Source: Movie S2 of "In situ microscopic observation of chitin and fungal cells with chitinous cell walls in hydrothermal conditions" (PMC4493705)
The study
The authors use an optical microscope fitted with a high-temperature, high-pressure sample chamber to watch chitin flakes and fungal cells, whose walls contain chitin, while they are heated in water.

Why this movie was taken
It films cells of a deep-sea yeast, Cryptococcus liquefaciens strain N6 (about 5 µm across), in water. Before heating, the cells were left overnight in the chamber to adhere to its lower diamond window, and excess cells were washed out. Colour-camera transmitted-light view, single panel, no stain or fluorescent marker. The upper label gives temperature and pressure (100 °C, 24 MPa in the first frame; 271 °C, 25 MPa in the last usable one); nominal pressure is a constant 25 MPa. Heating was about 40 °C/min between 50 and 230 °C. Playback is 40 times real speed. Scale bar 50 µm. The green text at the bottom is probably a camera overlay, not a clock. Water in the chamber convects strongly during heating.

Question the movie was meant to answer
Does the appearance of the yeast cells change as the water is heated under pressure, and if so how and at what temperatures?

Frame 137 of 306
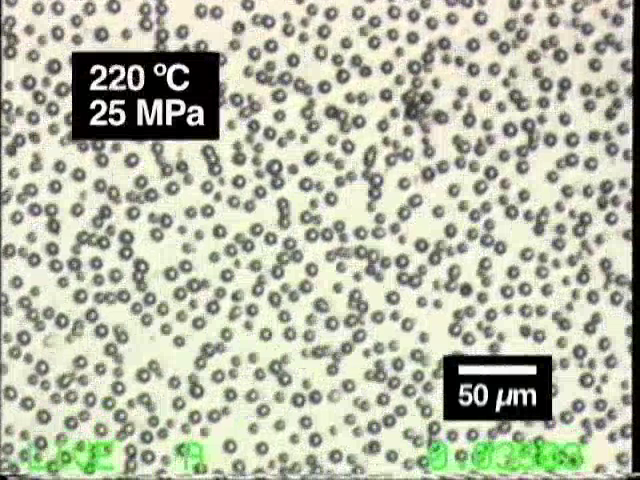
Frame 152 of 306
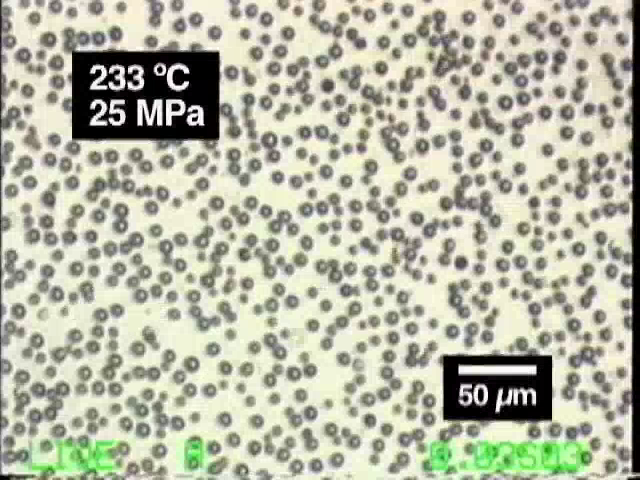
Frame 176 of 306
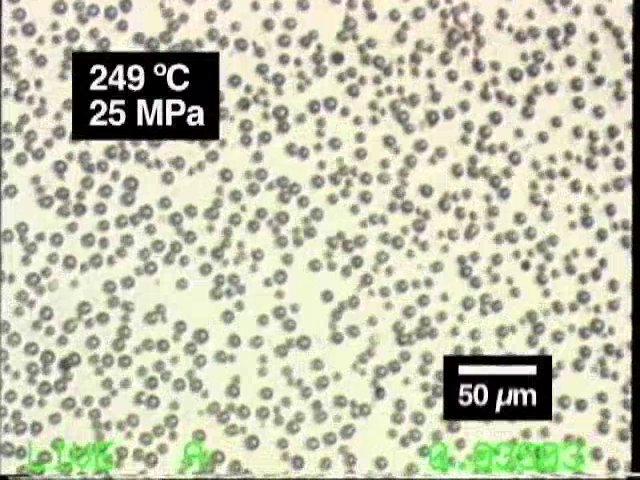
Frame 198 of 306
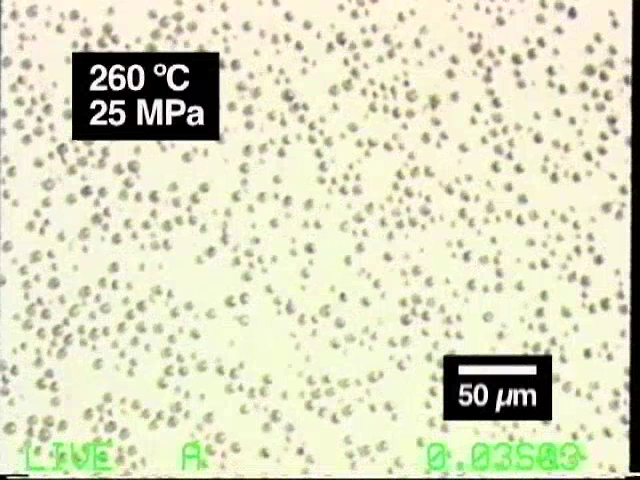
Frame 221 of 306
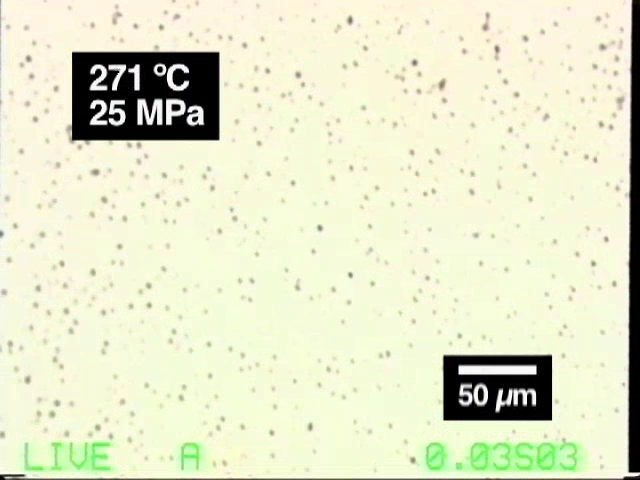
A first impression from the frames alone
Most surviving bodies end as one small dense dot each, which could be a condensed or oily core instead of a wall remnant. Seen: discs become crescents and then solid dots perhaps half the earlier width, generally one at a former cell position, with no bursting. Known: lipids resist dissolution in hot water better than protein fragments, and some yeasts store lipid droplets. Inference: as contents dissolve, lipid or insoluble protein products could coalesce into one drop per body, held by a nearly invisible wall. A collapsed chitin or chitosan wall is the rival. A weakly refracting but full-sized body could also show only its focused centre, so the dot width may not be the body width.

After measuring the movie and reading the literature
Heated yeast cells shrink to fading tiny dots
Yeast cells heated in pressurised water above about 250 °C shrink to tiny dots, most of which keep fading up to 300 °C; the paper already plots this shrinkage, and the film cannot tell whether a dot is oil, protein or wall.

What the dots are made of cannot be tested on this film: there is no focus series, dye, Raman spectrum or isolated-wall control. What can be tested is their shape and fate.

The shrinkage is real. The darkest third of 233 isolated bodies narrow from 6.4 µm apparent diameter at frame 194 to 3.4 µm at frame 221, and 65% of 392 dots at 271 °C sit on a tracked former body, against 12% by chance. No bursting is visible.

Two parts of the description need correction. First, the crescent is mainly an optical appearance. The dark side lies to the lower left in 15 of 79 bodies at frame 183, 58 of 87 at frame 184 and 28 of 91 at frame 185, so it appears and disappears within single frames; it returns at frame 192 in 115 of 178. A first version of this test, centred on the darkest point, disagreed (83 of 220), but that centre moves with the notch. Focus or oblique light is the likely cause (inference). Second, the dots are not an end point. The film continues to 300 °C. Of 170 dots followed from frame 221, 117 lose over 75% of their peak darkness, 39 lose less, and 14 keep at least 70%. Tracking loss and focus could exaggerate the fading. Width stalls near 3 µm, which is blur, as the instrument resolves 2 µm; 'solid' and 'dense' cannot be read from these images.

So most followed dots show no stable core. A full-sized darkened body is also unlikely: the average of 128 isolated dots has no outline at the former radius, where an added 0.005 ring would have shown. The best inference is gradual collapse and dissolution, leaving an unresolved residue. Oil is not excluded, because yeast glycerides themselves break down at 240-300 °C. Wall remnant is not excluded, although chitin and hyphae last to about 380-390 °C. The 14 persistent dots could be special cells or debris; the cell-free chitin movie shows similar specks.

The source paper already reports the result. Figure 3 plots diameter falling to about 2 µm and shows the 270 °C dot, Figure S3 shows the field to 290 °C, and the text says the residue's fate could not be determined and products were not recovered. Nothing in the movie specifically supports the oily core. Lipid-free walls heated the same way, or Raman in place, would decide.

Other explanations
(1) Oily or condensed core in each body (about 15%). FOR: compact dots, no bursting, 14 of 170 nearly constant. AGAINST: 117 of 170 lose over 75% of darkness. By inference an unchanged oil drop should gain contrast as hot water's refractive index falls; but yeast glycerides give way to fatty acids between 240 and 300 °C, so oil could fade too. Droplet optics are below resolution: untested.
(2) Collapsed chitin-rich wall alone (about 15%). FOR: chitin flake and hyphal residue last to 380-390 °C. AGAINST: most dots fade by 300 °C, unless the wall remnant is too small to resolve. Could be part of the main explanation.
(3) Full-sized pale body showing only its focused centre (about 5%). FOR: focus-like changes do alter appearance. AGAINST: no full-size dark outline, with injected-ring control; gradual narrowing between the jumps. Phase-only shell remains possible.
(4) Debris unrelated to cells: rejected for most dots (65% against 12% co-location), likely for some constant dark specks; the 14 persistent dots were not separated into cell-derived and debris.

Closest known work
PMC4493705 (source, opened): same cells and dots, diameter plotted; residue identity left open. What is left beyond it is minor: most dots keep fading (117 of 170), and the notch switches on and off between single frames. PMC4605089 (opened, passages): oleaginous Cryptococcus curvatus in hydrothermal liquefaction; biocrude at 240 °C rich in glycerides, at 300 °C in fatty acids, plus solid char; SEM of 240 °C co-solvent char shows cracked, splintered particles. Bulk lipid-rich biomass, no live single-cell imaging, no dots. PMC7175172 (not opened, abstract only): yeast chitin-glucan complex insoluble in water. PMC5404263 (not opened): C. liquefaciens capsular polysaccharide, no heating.

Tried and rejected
A check returned nothing; rerun as a check. The backward montage in a check was contaminated by label text; repeated with a stricter mask. Counts before about frame 198 merge touching cells, so single-body measures were used. Width after frame 221 rejected as a size measure (blur floor). Notch test centred on the darkest point failed (83 of 220); replaced by body-outline centring, which includes only isolated, round, suitably sized bodies. Positions with a tracked body but no dot at 221 show a faint narrow centre (0.021 against 0.012 at r=5-6 px, n=188), so 'vanished' bodies may leave sub-threshold residue; no full-size ghost. Nearest-neighbour tracks can swap or drop dots, which would overstate fading in a check. Searches found no other single-cell hydrothermal film of yeast; they cover open titles and abstracts only.

